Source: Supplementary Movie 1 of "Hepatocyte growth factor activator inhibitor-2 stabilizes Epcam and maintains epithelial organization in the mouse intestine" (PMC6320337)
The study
Spint2 encodes Hai-2, a transmembrane serine protease inhibitor made by epithelial cells. The authors made mice with a floxed Spint2 gene and tamoxifen-inducible Cre (CreERT2), so that the gene can be deleted after birth or in culture, and test what Hai-2 does in the intestinal epithelium.

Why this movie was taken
It shows three-dimensional small-intestinal crypt organoids from a Spint2 LoxP/LoxP CreERT2 mouse, grown in Matrigel without the stroma and microbes present in the animal. They were treated with 4-hydroxytamoxifen (4-OHT; 1 µM in the paper's organoid experiments), which activates Cre to delete Spint2. Single grey-scale transmitted-light view (the paper's matching stills are phase contrast), no fluorescent marker; black side bars are only padding. Organoids lie at different depths, so some are out of focus. The printed clock runs from 20:00:00 to 38:00:00, read as hours, probably since 4-OHT was added (not stated). No scale bar. A separate movie shows vehicle-treated controls.

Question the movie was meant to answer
Does the appearance of the organoids change over time after Spint2 deletion is induced in culture, and if so, how and when?

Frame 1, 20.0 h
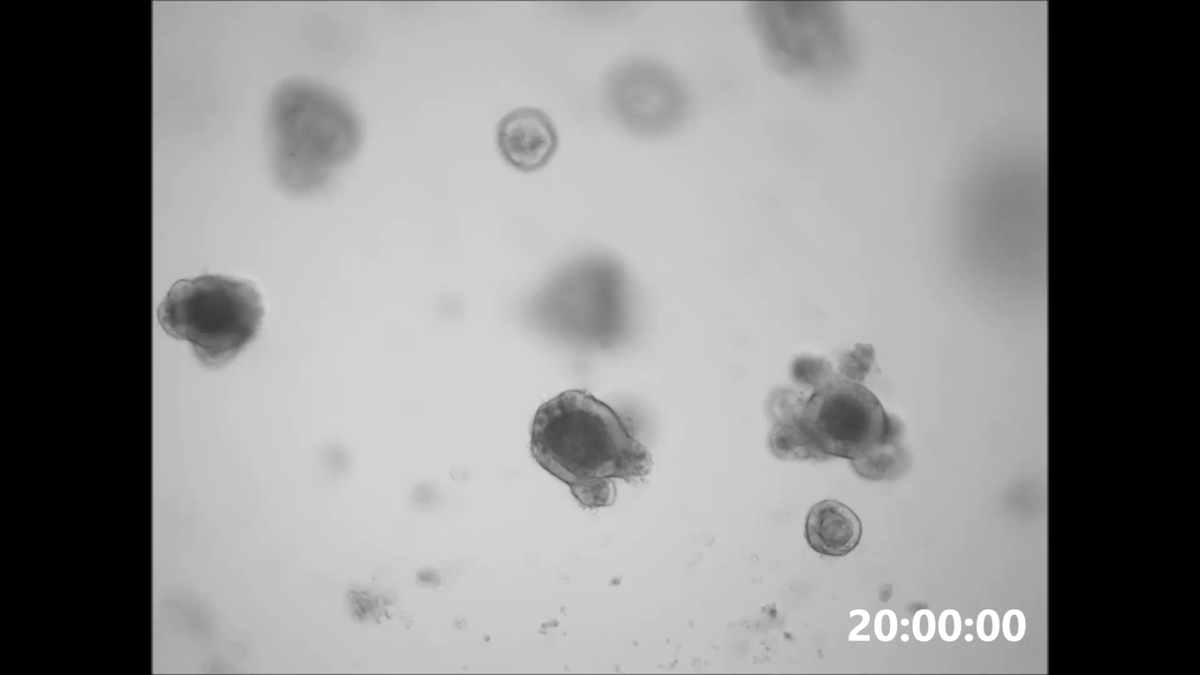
Each organoid is a closed, single-layered epithelium with its apical face turned inward to a lumen and its basal face against Matrigel. In such cultures generally, Lgr5+ stem cells and Paneth cells occupy the crypt-like buds, and their progeny differentiate as they move into the villus-like central body and are finally shed into the lumen. Hai-2 restrains membrane serine proteases such as matriptase and prostasin. In other work, unrestrained matriptase cleaves EpCAM and claudin-7 is lost, which should weaken cell-cell cohesion; yet mice with cleavage-resistant EpCAM still develop intestinal failure without Hai-2, so other matriptase targets probably matter too (PMC10482385). With no stroma or microbes here, the experiment asks whether the epithelium itself needs Hai-2.

At 20 h, most epithelia in focus still hold together. The two small cysts, probably young or unbudded organoids, keep a smooth, continuous wall around a lumen, and the large central organoid has a clear epithelial rim around a dense core, most likely accumulated shed cells and mucus. The organoid to its right carries several buds, so crypt domains had formed. Integrity is not perfect, though: one bud of the central organoid and one upper bud of its neighbour look ragged and granular, with loosely rounded cells. This could be early Hai-2 loss, but the vehicle-treated culture also contains ragged clumps, so ordinary culture damage or cell death is as likely. One frame cannot show how completely Spint2 has been deleted or how much Hai-2 protein remains.

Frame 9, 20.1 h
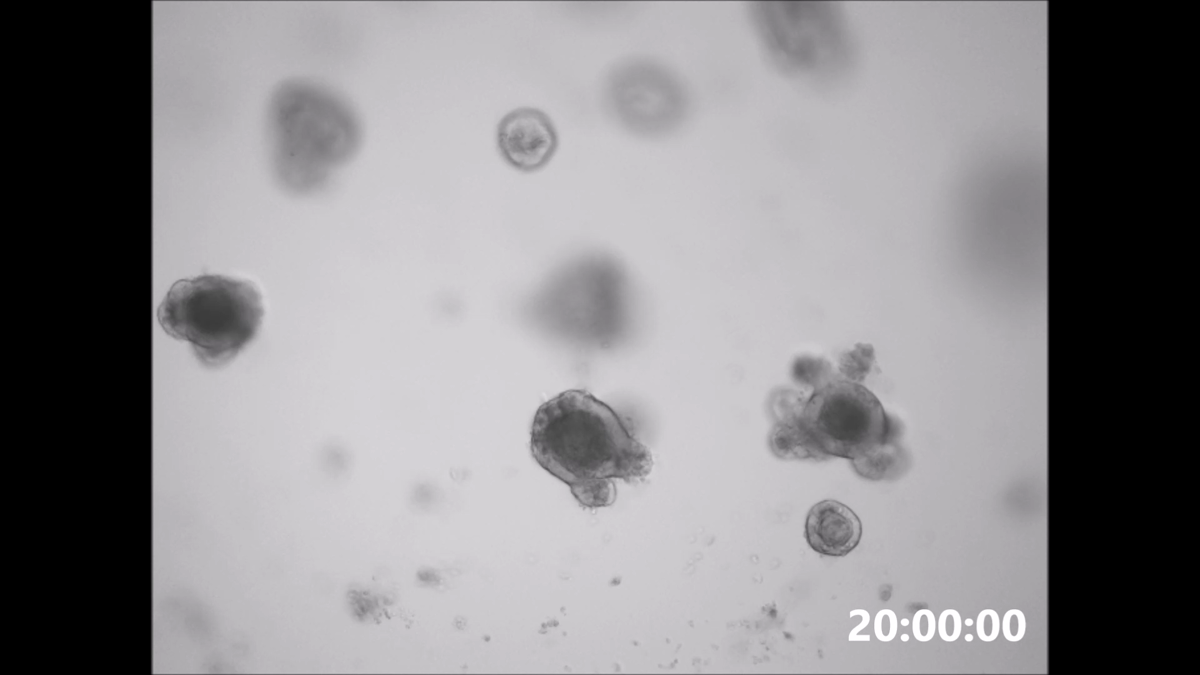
The organoids show no biological change here: the printed clock still reads 20:00:00, so this is effectively the same time point, and the slight shift in overall tone comes from the video rather than the tissue. The two small cysts keep their continuous walls, the central organoid keeps its epithelial rim around the dense core, and the ragged buds on it and its neighbour have lost no further cells.

This stillness therefore says nothing about whether the epithelium tolerates Hai-2 loss. It only fixes the baseline: most epithelia are intact and a few buds are already disordered. If losing Hai-2 weakens cohesion, the most informative places to watch are the smooth cyst walls and the central organoid's rim, since damage starting there could not be put down to the raggedness already present.

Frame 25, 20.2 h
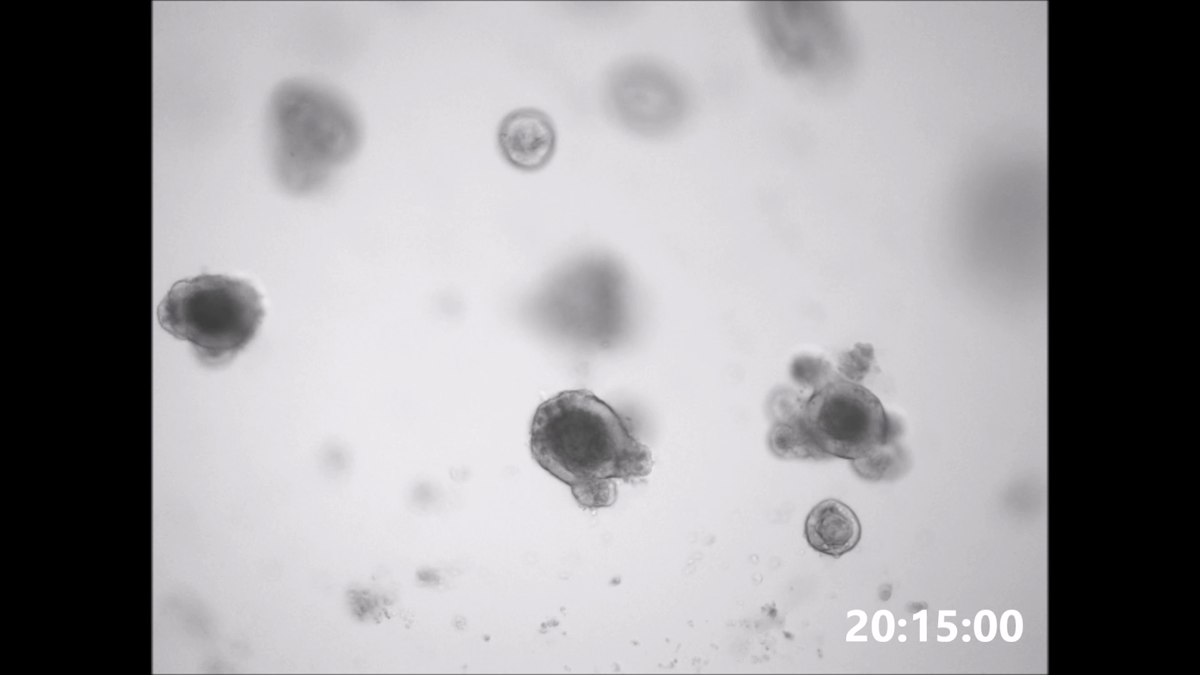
The epithelia hold their form through this first real interval, 15 minutes on the printed clock. Both small cysts keep closed walls, the central organoid keeps its rim around the dense core, and the organoid at the far left keeps its outline and the clear bulge at its outer end. The ragged buds have neither spread nor visibly shed more cells. The tissue looks paler only because the whole field brightened, and the slightly different texture inside the upper cyst is small enough to be a focus shift.

Fifteen minutes is short compared with cell turnover or bud growth in such organoids, so this mainly rules out abrupt collapse. If Hai-2 is already falling, cell-cell adhesion is still sufficient to hold these walls together. Alternatively, enough inhibitor protein may remain after Cre acts, since deleting the gene does not remove protein already made. The movie cannot separate these possibilities.

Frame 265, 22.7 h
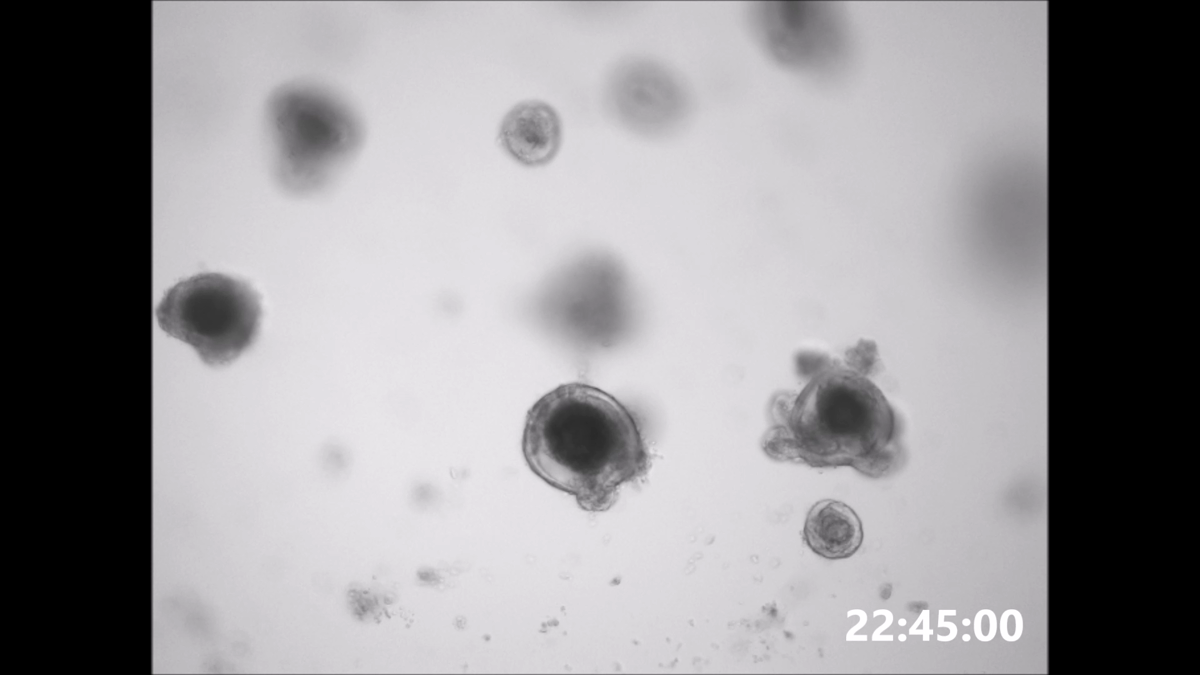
The two large organoids inflate together: fluid is probably accumulating in their lumens, stretching the epithelium around it. Over two and a half hours the central organoid's projected area grows by about a quarter and its budded neighbour's by about a tenth, along much the same time course. The central organoid rounds up, its wall becomes smoother and thinner, and a clear space opens between the wall and the dense core. Intestinal organoids generally inflate when chloride secretion draws water into a sealed lumen. If that is the cause, these walls still hold pressure, which argues against a gross barrier failure so far. The lower cyst also enlarges by about a tenth and stays closed; the upper one enlarges less and its outline begins to soften.

The cores also darken, here and in the far-left organoid, consistent with more shed or dying cells packing the lumen. The central organoid's ragged bud shrinks against the expanding body, either drawn into it or losing cells.

Vehicle-treated organoids also enlarge, though more slowly, darken at the core and absorb buds into the body, so none of these changes can by itself be attributed to Hai-2 loss.

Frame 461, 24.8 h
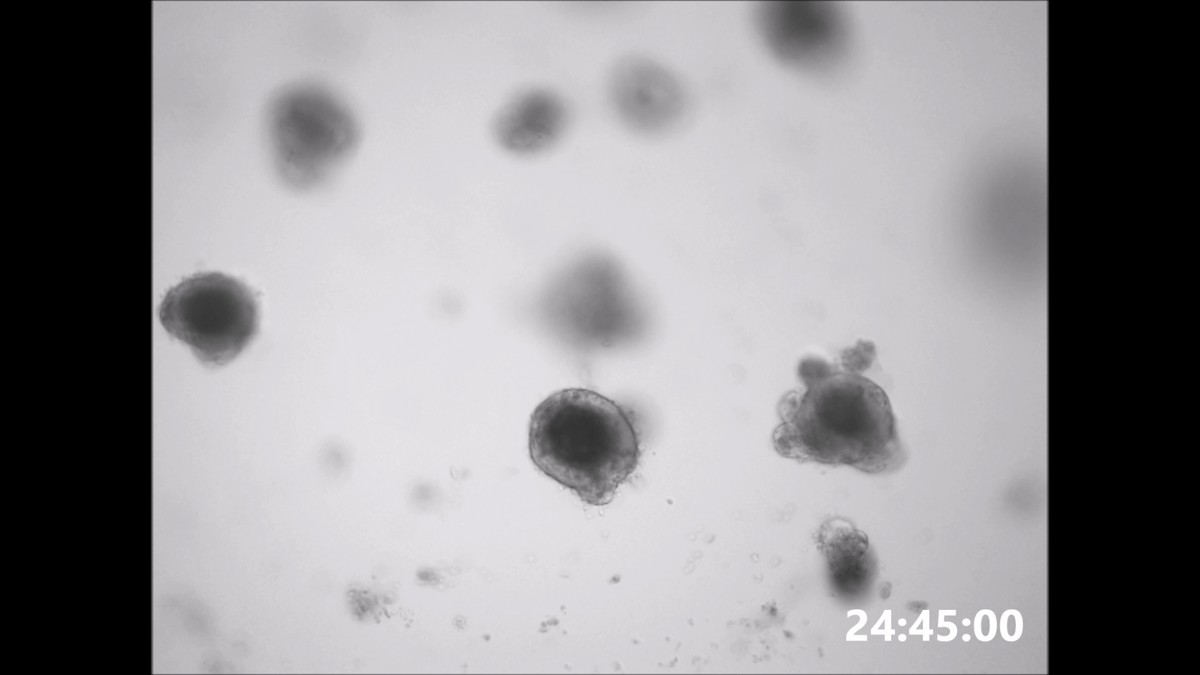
The epithelium now begins to fail, and the small cysts go first, the upper one gradually and the lower one abruptly. The upper cyst's smooth ring softens from about 23:00; by 23:15 to 23:30 its outline is lopsided and its dense contents lie against one side, and it goes on elongating, although it is also drifting out of focus. The lower cyst first swells, gaining about 12% in projected area between 22:45 and 23:30, so its wall was probably still sealed. By 23:45 it has given way: a remnant of loosely rounded cells with a clear blister stays where the cyst was, while a dense clump lies outside the old outline, enlarging the footprint by about 30%. The packed contents were therefore probably expelled through a breach, perhaps driven by luminal pressure, rather than condensing in place.

The large organoids change more slowly, reversing their earlier swelling. The central one loses about 16% of its area, its wall turns granular and the clear space around its core narrows; its neighbour loses about 12% and its distinct rim. Fluid may be leaking through weakened junctions. Contraction is a serious alternative, because organoids lacking EpCAM show raised myosin light-chain phosphorylation (PMC7912093); reabsorption or cell death could also contribute. A smooth round vesicle on a vehicle-treated organoid keeps its wall for many hours, but one example cannot show that cysts never collapse in control culture.

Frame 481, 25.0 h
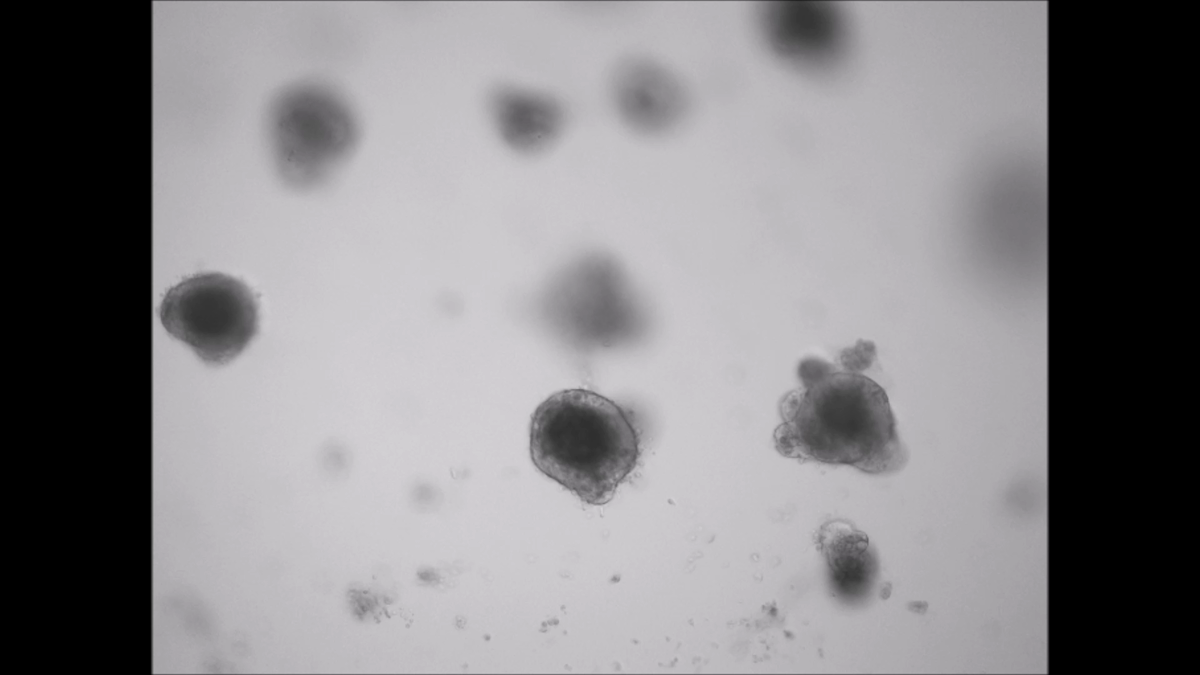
The upper cyst, the smaller and darker of the pair above the central organoid, takes a further step in its collapse. At 24:45 it was already a lopsided oval with dense material against one side and a paler end. A quarter of an hour later it is angular, with its dense part drawn out in a new direction. Its contents may be pressing out through a weakened wall, as probably happened in the lower cyst, or a contracting wall may be turning them, though no rupture or escaping cells can be resolved. In the same step its larger companion darkens at its centre and the organoid at the upper edge of the field darkens markedly. Both are out of focus, but material in focus elsewhere stays equally sharp, so a general focus shift is unlikely; these organoids are probably condensing too.

The larger epithelia in focus hold. The central organoid keeps its granular wall, and its neighbour keeps its body outline and attached buds, so their slow decline has not become collapse. The fallen lower cyst keeps its blister and dense clump, with no sign of resealing. Organoids are failing at different times, perhaps because Hai-2 loss or wall tension differs between them.

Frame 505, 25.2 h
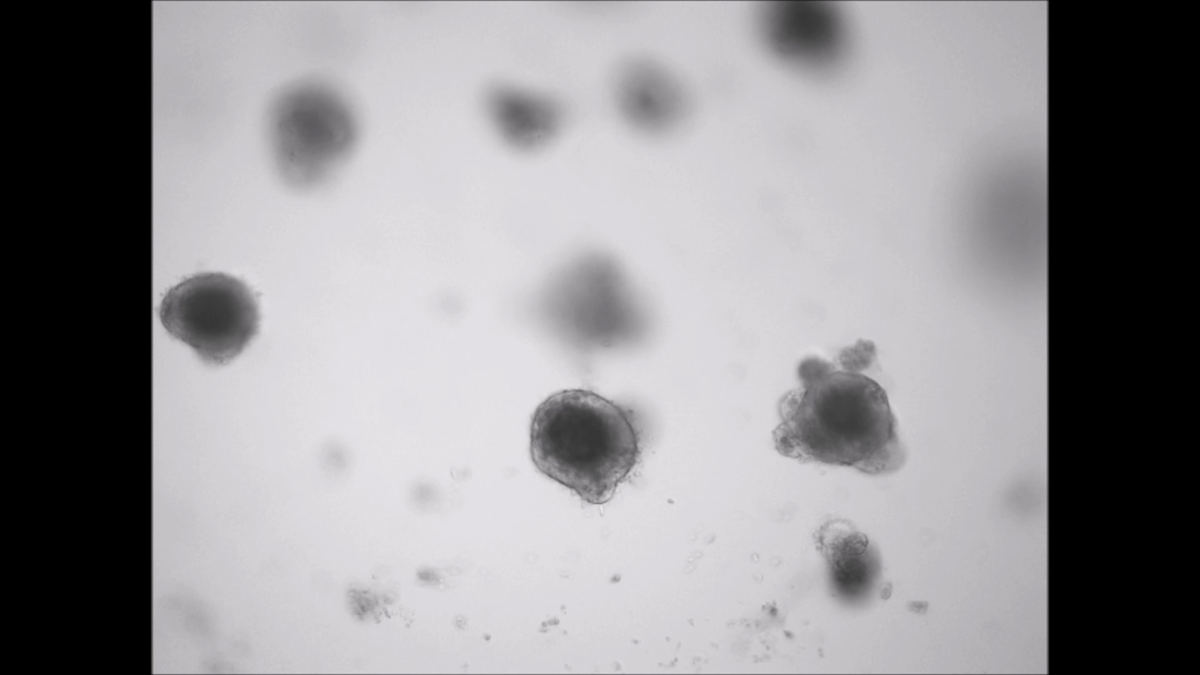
The right-hand organoid shows no new failure in this quarter-hour; its two side buds, facing the central organoid, are in the middle of a slow shrinkage. The lower one has lost about a quarter of its area since 24:00 but almost none between 25:00 and 25:15, when its outline only puckers and becomes slightly more angular. So gradual a loss suggests fluid draining from the bud or its wall contracting, rather than a rupture. Because vehicle-treated organoids also draw buds into the body, shrinkage alone does not show weakened junctions. If the bud is a crypt domain, stem and Paneth cells could be affected, though nothing here identifies them.

The upper cyst is drawn out further on the same side, so its change of shape is continuing, although it is out of focus. The central organoid keeps its granular wall, and the fallen cyst keeps its blister without resealing.

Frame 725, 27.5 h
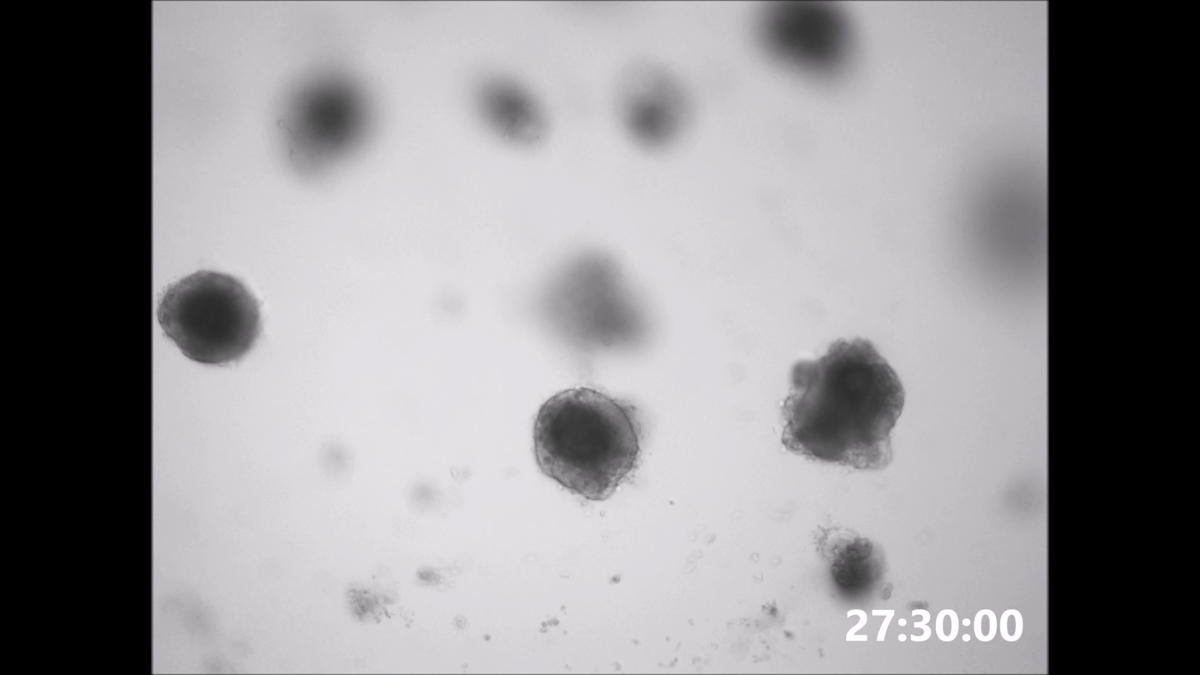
The larger right-hand organoid now reorganises as a whole, and its dense core leaves the centre. From about 25:45 the core darkens and spreads, and from 26:00 its darkest part moves toward the upper buds; by 27:30 dense material nearly fills the body. The upper buds lie against the body and merge with its outline because the body bulges toward them, while the side buds shrink into a granular fringe. The whole organoid becomes no smaller, so this is packing and displacement of contents more than simple deflation. Dying cells accumulating inside would darken it, and a wall contracting unevenly, or yielding on one side, would move the mass. No cells can be seen streaming out.

The central and far-left organoids become rounder as their protruding bulges are absorbed, but the central one keeps a continuous outline, so its epithelium is not visibly breached. The out-of-focus organoid at upper left also darkens and compacts late in the interval, and the larger of the small pair begins to gather its dense material at one end. The fallen cyst's clump becomes more compact beside its fraying blister.

The upper cyst settles into an oval with dense material at one end and a paler granular remnant at the other, much like the fallen cyst, so it has not regained its wall.

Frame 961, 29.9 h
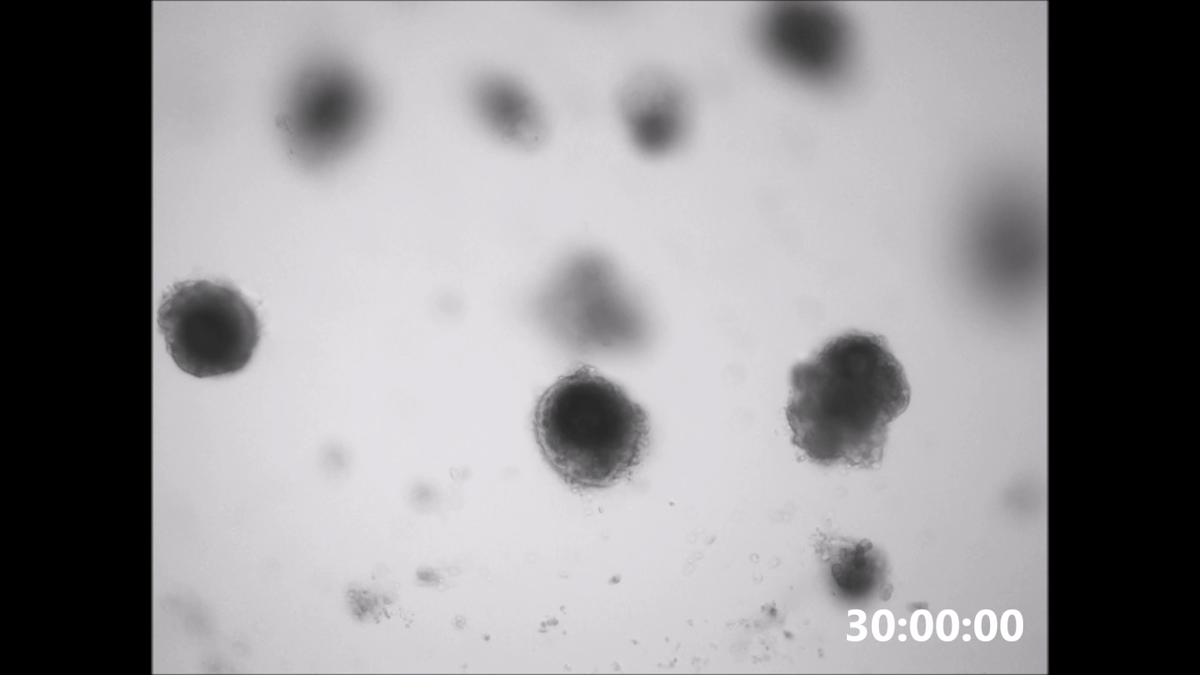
The central organoid's epithelium now begins to lose its smooth, sheet-like wall, the change that best separates loss of cohesion from simple deflation. Between 28:00 and 29:00 it first widens again by almost a tenth as its core broadens and darkens, still inside a thin continuous outline. From about 29:00 the core starts moving toward the blurred organoid above it, covering roughly a seventh of the organoid's width by 30:00. Rounded cells now protrude basally, toward the Matrigel, on the side the core approaches and along one flank, while the opposite side keeps a smooth wall. The wall may therefore be giving way where the contents press on it. Cells loosening after matriptase is released from control would fit, but dying cells also round up and bleb, and the darker core suggests death is rising too. Most of these cells stay attached, so this is fraying rather than rupture.

The far-left organoid's core also moves away from its upper side, where its edge roughens late on. In the right-hand organoid the dense core continues toward the former upper buds as the lower fringe pales and crumbles. The larger of the small out-of-focus pair now has a compact clump at one end, resembling the fallen cyst. Disorder is spreading, still out of step.

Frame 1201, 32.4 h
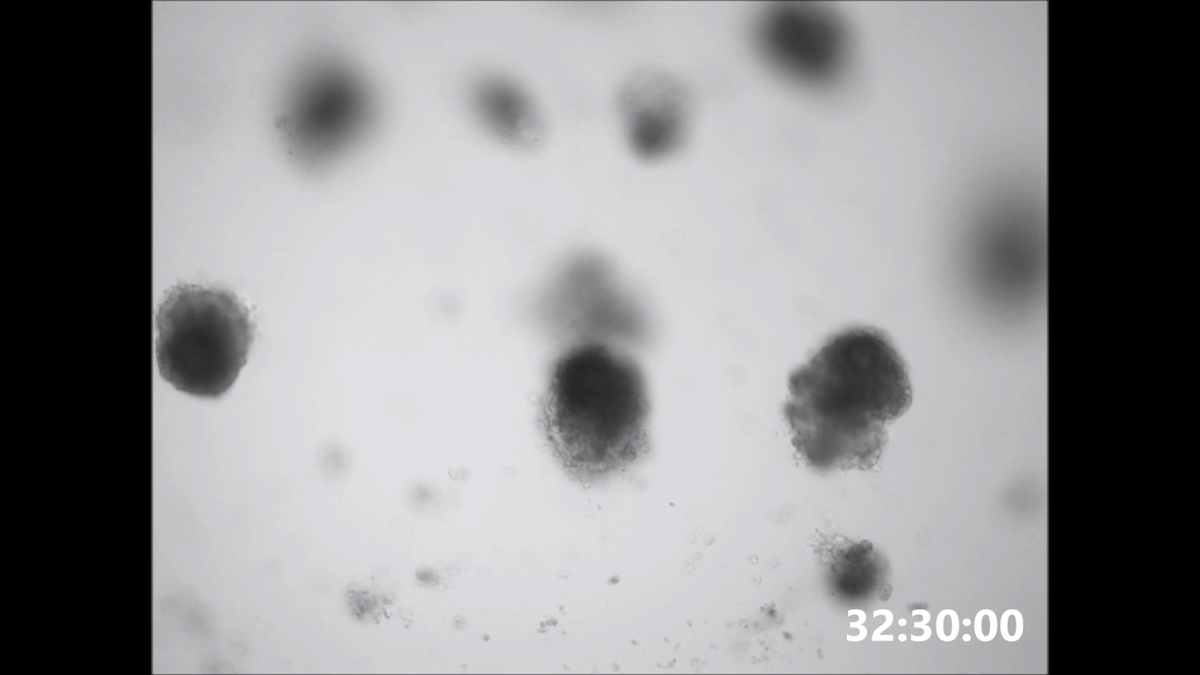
The central organoid now separates into two parts: its dense core, already displaced by 30:00, moves by about another quarter of the organoid's width and pushes beyond the former wall, while loosened cells trail behind as a granular skirt. The shift is gradual. By about 31:15 no distinct wall is visible on its leading side, although that side is also leaving focus; on the opposite side an arc of smooth wall survives longer, then breaks up. At 32:30 the core bulges toward the blurred organoid above, though that one lies at another depth, so contact is uncertain. The wall has probably yielded on the leading side, letting packed luminal material out. Alternatively, a still-cohesive part of the epithelium is contracting away from cells that have lost adhesion.

The far-left organoid shows a similar asymmetry, elongating as its dense part moves away from a thickening cap of rounded cells. The right-hand organoid divides more clearly into a compact dark lobe and a paler, crumbling lower part. Cohesion is thus failing unevenly within each epithelium, while the already collapsed cyst changes little.

